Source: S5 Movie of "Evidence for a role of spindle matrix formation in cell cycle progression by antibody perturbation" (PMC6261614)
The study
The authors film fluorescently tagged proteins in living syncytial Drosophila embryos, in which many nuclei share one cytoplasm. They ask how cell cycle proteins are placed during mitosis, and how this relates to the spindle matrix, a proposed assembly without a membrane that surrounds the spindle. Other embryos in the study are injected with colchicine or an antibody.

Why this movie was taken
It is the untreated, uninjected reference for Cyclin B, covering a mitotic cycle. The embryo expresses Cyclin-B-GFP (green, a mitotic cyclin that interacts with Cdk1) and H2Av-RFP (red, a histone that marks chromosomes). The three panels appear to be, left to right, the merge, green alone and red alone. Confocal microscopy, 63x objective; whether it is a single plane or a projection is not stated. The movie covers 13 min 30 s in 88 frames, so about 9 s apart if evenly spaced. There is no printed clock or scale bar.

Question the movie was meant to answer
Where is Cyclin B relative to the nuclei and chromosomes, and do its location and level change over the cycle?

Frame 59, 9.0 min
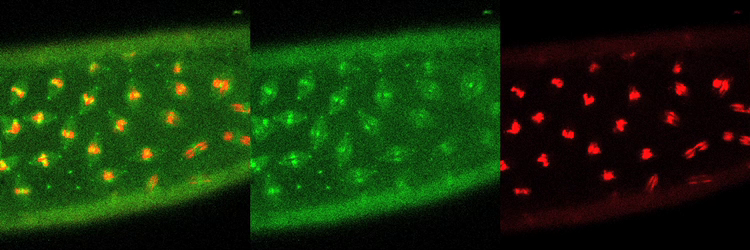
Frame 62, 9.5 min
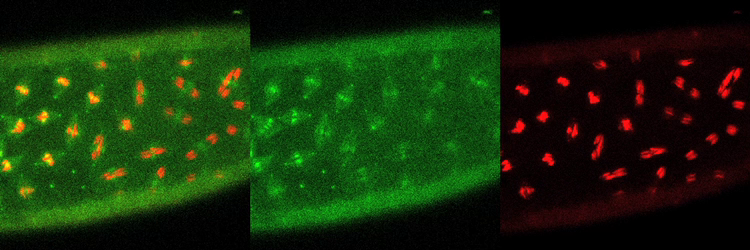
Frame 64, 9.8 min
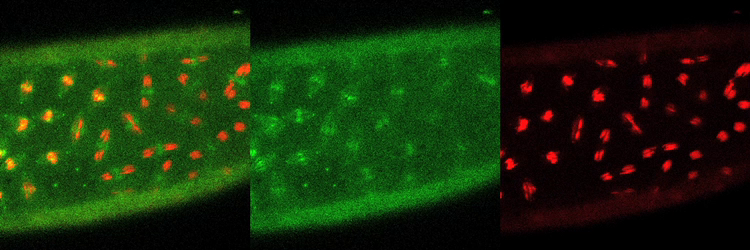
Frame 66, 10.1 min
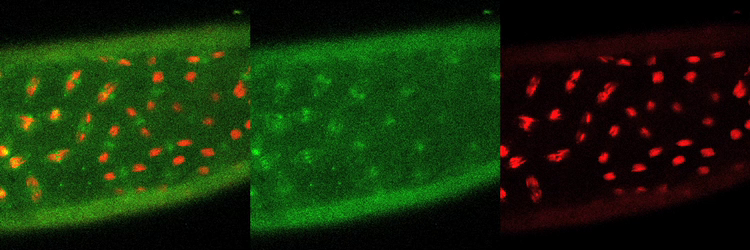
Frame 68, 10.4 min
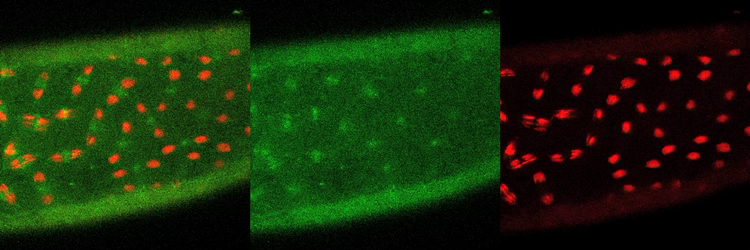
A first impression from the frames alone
Cyclin B is lost in two travelling steps, spindle first and cytoplasm later, with a brief cytoplasmic rise between them. Seen: spindle Cyclin B falls before or during sister separation while nearby cytoplasm is still bright or slightly brightening; the cytoplasm dims about 0.7 to 1.1 min later in the same order, by over 40% at the leading end by the close. Known: APC/C-dependent destruction of spindle Cyclin B from poles to equator has been described in fly embryos, and global cyclin oscillation is thought to be weak in early syncytial cycles, so a large cytoplasmic fall deserves attention. Inference: spindle-bound Cyclin B may be partly released before destruction, or the spindle may supply activated APC/C to the cytoplasm. The interval could reveal how far a spindle-derived signal spreads.

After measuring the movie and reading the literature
Cyclin B fades from spindles, then cytoplasm
In one living fly embryo, a protein that keeps nuclei in mitosis lost half its signal on all 19 spindles measured about 1.2 minutes before it did so in the nearby shared cytoplasm, with both losses sweeping across the embryo as a wave.

What cannot be tested here comes first. There is no degradation-resistant Cyclin B, no volume data and no second untreated embryo among the movies opened, so destruction and release cannot be separated and the result rests on one embryo.

Fly embryos in the syncytial stage leave mitosis as a wave. In this uninjected Cyclin-B-GFP embryo the wave enters from the right, and Cyclin B leaves two places at two times. At all 19 spindles followed, the nearby cytoplasm lost half its signal after the spindle did, by a median of 1.24 min. Spindle dimming began about half a minute before sisters visibly parted in 15 of 16 timed cases, and was half done 0.4 min after. Both losses cross the field at about 189 px/min, and the lag does not change with position. The local cytoplasm falls by 32-47%; only 6 of 19 places exceed 40%, all near the leading end. Bleaching or focus does not give this order, although the green rim falls 11%.

The "brief rise" is real but mostly not a separate event. Cytoplasm was already climbing, at 4.3 levels/min, and slowed to 3.1 while spindles emptied. The excess above trend averages 1.4 levels and is missing in 5 of 19; beside the spindle it is 3.7, missing in 6 of 19, and blur or spindle widening could add to it. Neighbouring measurements overlap, so these counts are not independent. Crediting the whole rise to release would account for about 29% of in-plane spindle loss, while the regional total falls. Most spindle Cyclin B is therefore destroyed or leaves the plane.

Other movies give partial controls. Antibody-arrested embryos only gain Cyclin B. Ran-Venus cytoplasm rises and then falls less than 10%. Against a Cyclin-B-specific reading, Polo-GFP cytoplasm also rises and falls. Colchicine-treated S7 loses nuclear-region signal without the cytoplasmic step.

The source paper says only that degradation commences in ana- and telophase; Fig 5 and S2 Fig leave cytoplasm out. The nearest paper opened, PMC5007356, restates a 2002 model of spindle destruction first and cytoplasm later, and sees slower cytoplasmic loss in neuroblasts. The two primary papers were not readable, so even the syncytial numbers may not be new.

I read this as a clear example of a known two-step loss. It does not show that spindles send active APC/C outward: the ring beside the spindle lags as long as wider cytoplasm, and a travelling Cdk1 switch acting at two thresholds would look the same.

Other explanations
1. Single loss process with spindle release: the spindle tops up the cytoplasm until spent, so the cytoplasmic fall is merely delayed. For: curves merge when spindle excess is gone; ring rises in 13/19 above trend. Against: at most 29% of spindle loss appears in the plane's cytoplasm and the total falls. ~40%, compatible with the best reading. 2. The rise is just continued accumulation or leakage after envelope breakdown. For: slope did not increase (4.3 to 3.1/min); 5/19 show no excess; Ran and Polo cytoplasm also rise. Against: small mean excess, flat-then-rising ring. ~65% for most of the rise. 3. Spindle exports active APC/C. For: literature model. Against: no spread out of single spindles was resolved, ring (1.27) and wider cytoplasm (1.24) lag equally, and a travelling Cdk1 switch with two thresholds predicts the same constant lag. Cannot tell, ~25%. 4. Bleaching, focus, flow or blur. For: green rim falls 11%; field flows ~14-16 px (corrected). Against: a position-dependent wave, level red rim, Ran control. Under 5% for the order; may inflate ring and fall sizes.

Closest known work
Nearest opened: PMC5007356 (passages). It says degradation begins at centrosomes and spindles at anaphase onset, restates the Raff et al. 2002 model that Fzy destroys spindle Cyclin B first and then spreads to destroy the cytoplasmic fraction, and reports slower cytoplasmic than centrosomal loss in fly neuroblasts. Same: two ordered pools. Left as possibly new: numbers for the lag, the cytoplasmic fall and the shared wave speed in a syncytial embryo. PMC1171302 (Huang and Raff 1999) and PMC2173543 (Raff et al. 2002) were tried and are not in the open collection, so priority for syncytial embryos is unresolved. PMC6706241 (passages): cytoplasmic Cyclin B1 falls abruptly at anaphase while a spindle/centrosome pool persists in S2 cells, the opposite order of survival. PMC7660922 (passages): CycB-GFP decay in cultured cells, APC3 around syncytial plates; no pool order in what I read. PMC4331435 (passages): cyclins constantly degraded and translated in syncytial divisions. Mitotic-wave papers by Deneke et al. and Vergassola et al. seen only as references (PMC6027435, search result), not read.

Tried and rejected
Distance-from-chromatin cytoplasm mask: same order, but gaps once sisters filled the field; replaced. Bleaching, focus and saturation as cause of the order: rejected, though the rim falls 11%. Lag growing with position: none, r=-0.01. Cytoplasm rising faster once spindles empty: rejected, slope falls 4.3 to 3.1/min. Full release without destruction: not supported in plane, not excluded in depth. S7 as an untreated repeat: rejected. Pole-to-equator order within spindles: not measured.

